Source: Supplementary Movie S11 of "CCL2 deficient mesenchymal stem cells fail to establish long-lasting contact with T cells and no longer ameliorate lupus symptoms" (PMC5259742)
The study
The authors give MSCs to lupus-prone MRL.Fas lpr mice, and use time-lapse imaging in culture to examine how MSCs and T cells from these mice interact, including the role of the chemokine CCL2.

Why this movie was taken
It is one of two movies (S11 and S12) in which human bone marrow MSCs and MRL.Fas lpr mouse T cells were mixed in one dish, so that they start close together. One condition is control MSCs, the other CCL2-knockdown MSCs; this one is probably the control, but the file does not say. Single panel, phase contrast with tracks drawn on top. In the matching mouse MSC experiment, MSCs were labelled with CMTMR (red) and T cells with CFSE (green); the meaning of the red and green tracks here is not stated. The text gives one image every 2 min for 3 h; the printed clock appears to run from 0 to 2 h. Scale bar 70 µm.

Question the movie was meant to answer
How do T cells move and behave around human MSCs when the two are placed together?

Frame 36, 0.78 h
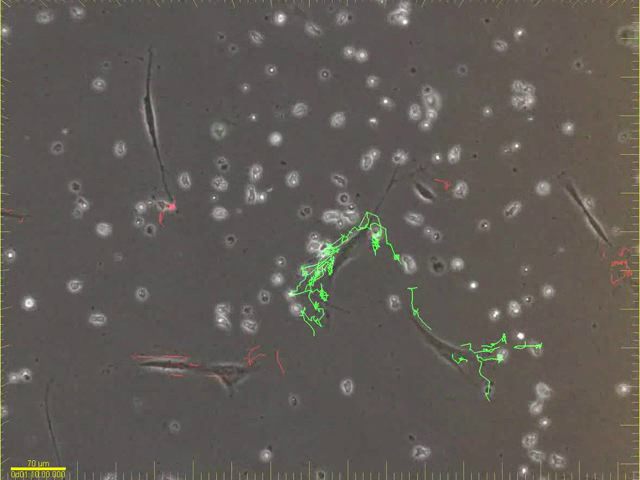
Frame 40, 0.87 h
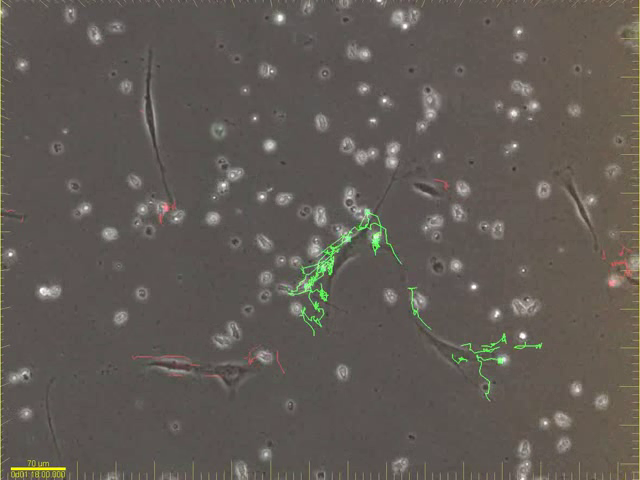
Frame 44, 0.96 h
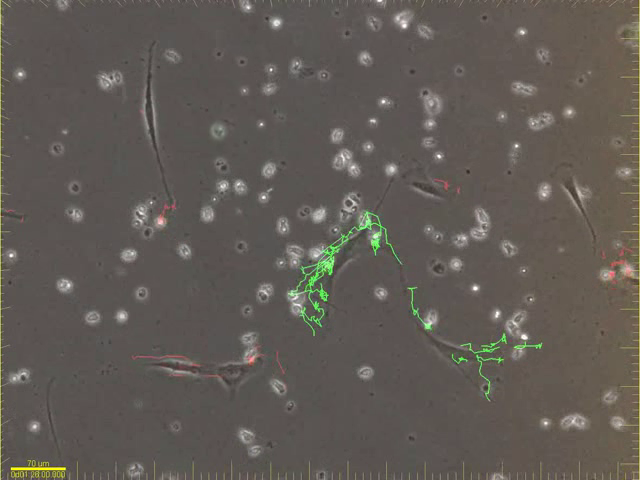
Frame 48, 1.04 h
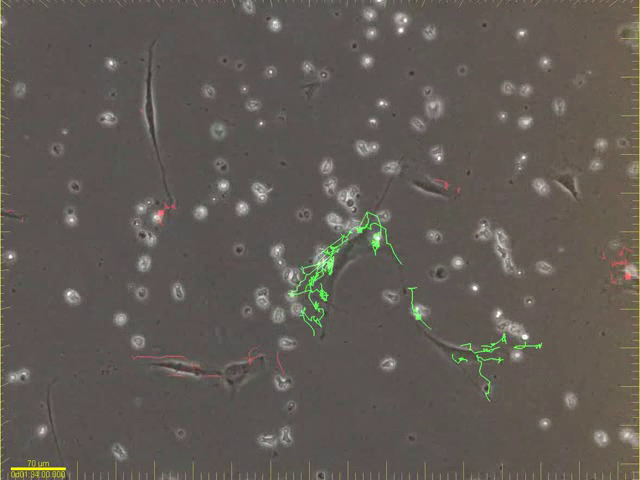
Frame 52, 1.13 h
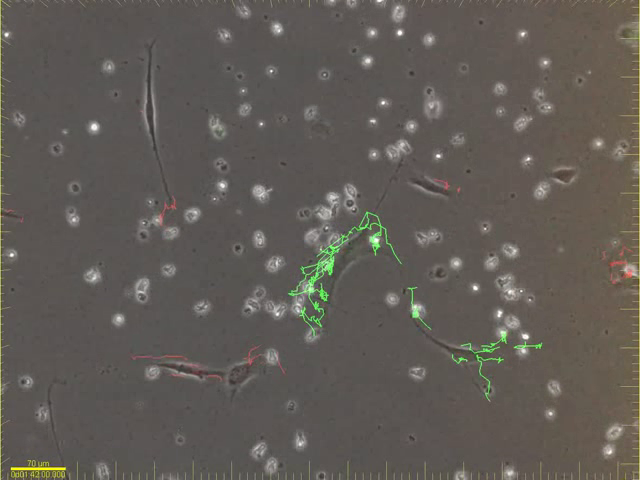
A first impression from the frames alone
T cells appear to carry or push a previously stationary dark round body about 40 µm. Seen: this body keeps nearly the same place from frame 1 to about frame 36 and shifts by several µm by about frame 42. Between about frames 55 and 60, while T cells merge into a file around it, a matching body appears roughly 40 µm away toward the lower flank. It then stays still to the end. Other dark bodies nearby move much less, which argues against stage drift or flow. Inference: it may be a dead or dying lymphocyte held on T cell rears, shoved by the file, or pulled by an MSC fibre. T cells repeatedly gather around it, so some clustering credited to the MSC may instead centre on this object.

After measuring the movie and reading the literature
Crawling T cells nudge a loose round body
One small dark round body that had kept nearly the same place for over an hour ended 46 micrometres away, most of it in a few minutes while crawling T cells touched it; the simplest reading is that moving cells bumped or dragged a loosely stuck particle, but the cause was not tested.

What is untested comes first: the cause of the movement, whether the body is dead, and whether it is pushed or carried. What is seen is one body and two moves.

Mouse lupus T cells crawl among human stromal cells. Above the bend of the central stromal cell lies a dark, round, ringed body. In consecutive enlarged frames it is one continuous object. It keeps nearly the same place for about 70 min, shifts 11 µm in frames 36-41, rests, creeps, then makes two 16 µm steps in frames 58-60 and is still for the last hour, 46 µm from its start. Fixed specks beside the path do not move. The clock shows 2 min per frame, so the movie lasts 3 h.

The large move happens with T cells pressed on both sides, and at frame 60 one lies in line behind it. Yet only 1 of 4 contact episodes moved the body much, and in the first move measured contact was below average, 0.22 against 0.25, although a T cell is seen touching it. The contact correlation rests essentially on one event; the raw step version was null. Loose bodies also creep alone: among 9 other ringed bodies, 2 drifted more than 10 µm with no contact scored, but none made a comparable jump. Those tracks favour untouched frames, so they do not test contact. By eye, three neighbouring bodies in this movie shifted beside T cells. In S12 one body moved about 28 µm, only partly with contact, and the correlation was null.

The simplest explanation is mechanical: a weakly attached passive body is bumped or dragged by passing cells. I give this about 75% for the large move. Spontaneous creep may explain the small one. A hidden tether to a flat sheet passing nearby is not excluded.

The wider idea, that crowding centres on this body, is not favoured. Crowding was high there beforehand and the vacated site emptied, but cells did not gather round the body at its new site: occupancy fell from 0.29 to 0.14. Dwell times of individual T cells were not measured.

The paper's parts that I read do not mention this. Figure S4 shows this field and reveals that control and knockdown stromal cells share one dish. The nearest paper opened shows astrocytes gathering corpses and a neuron pulling one; what is left as new is only the cell type, in a single event. Interest is low.

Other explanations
1. Identity swap: about 2%; continuous in frames 54-61.
2. Stage drift, flow or spontaneous creep: about 10%. Drift is excluded by fixed specks. Creep without contact is real: a small bright body moved about 20 px in frames 17-29; 2 of 9 ringed bodies drifted over 10 µm. It may explain the first, 11 µm move; no untouched body showed a 16 µm step.
3. MSC fibre or flat cell pulls: about 8%. A flat dark triangular sheet approaches from frame 57 without visible touching; a tether below resolution is not excluded.
4. The body is alive and crawls: about 5%; it stays round, nearly still for 70 min before and 60 min after.
5. T cells cluster on this body rather than on the MSC (first reader): not favoured, one event. For: before the moves the annulus around it held more cell signal (0.32 at its site) than 95% of random points (0.20), and the vacated site fell from 0.25 to 0.09-0.12. Against: after the move occupancy around the body fell 0.29, 0.24, 0.14, its new site was already 0.22-0.34 before arrival, and the old site recovered to 0.20. Halos of satellite bodies inflate these values. Matched-distance dwell times of individual T cells, which this claim needs, were not measured.

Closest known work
Nearest: PMC3312890 (opened by passages): in time-lapse, astrocytes gather free-floating dead cells and a neuron pulls an adhering corpse towards itself. Same: a living cell displaces a corpse in culture. Different: neural cells, death documented, purposeful gathering and engulfment. Left as new here: only that the movers are T cells beside MSCs, in one event.
PMC8100528 (opened by passages): T cells on neural cells; dead cells and debris excluded from tracks; uropod anchoring. No displaced body in the passages read.
PMC7937648 (opened, no keyword match): activated T cells adhere rapidly to MSCs.
PMC5847236 (not opened; search abstract only): model of cells shoving cells.
Uropod and transport searches returned no paper on T cells carrying a dead body; uropod capture of bystander cells is recalled from memory, not verified.

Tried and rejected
Unanchored template and minimum tracking hopped onto neighbours. Automatic linking of small bright bodies mixed live and dead cells; used only where checked by eye. My earlier statement that isolated ringed bodies move only 0.6-2 µm was selective and is withdrawn: two drifted 13.9 and 17.7 µm and others 7.0 and 9.9 µm. Contact test on other ringed bodies is uninformative because the template loses touched bodies. S12 contact correlation null (0.12, P=0.28), with likely mistracking at frames 43-48. Raw contact-step correlation null.

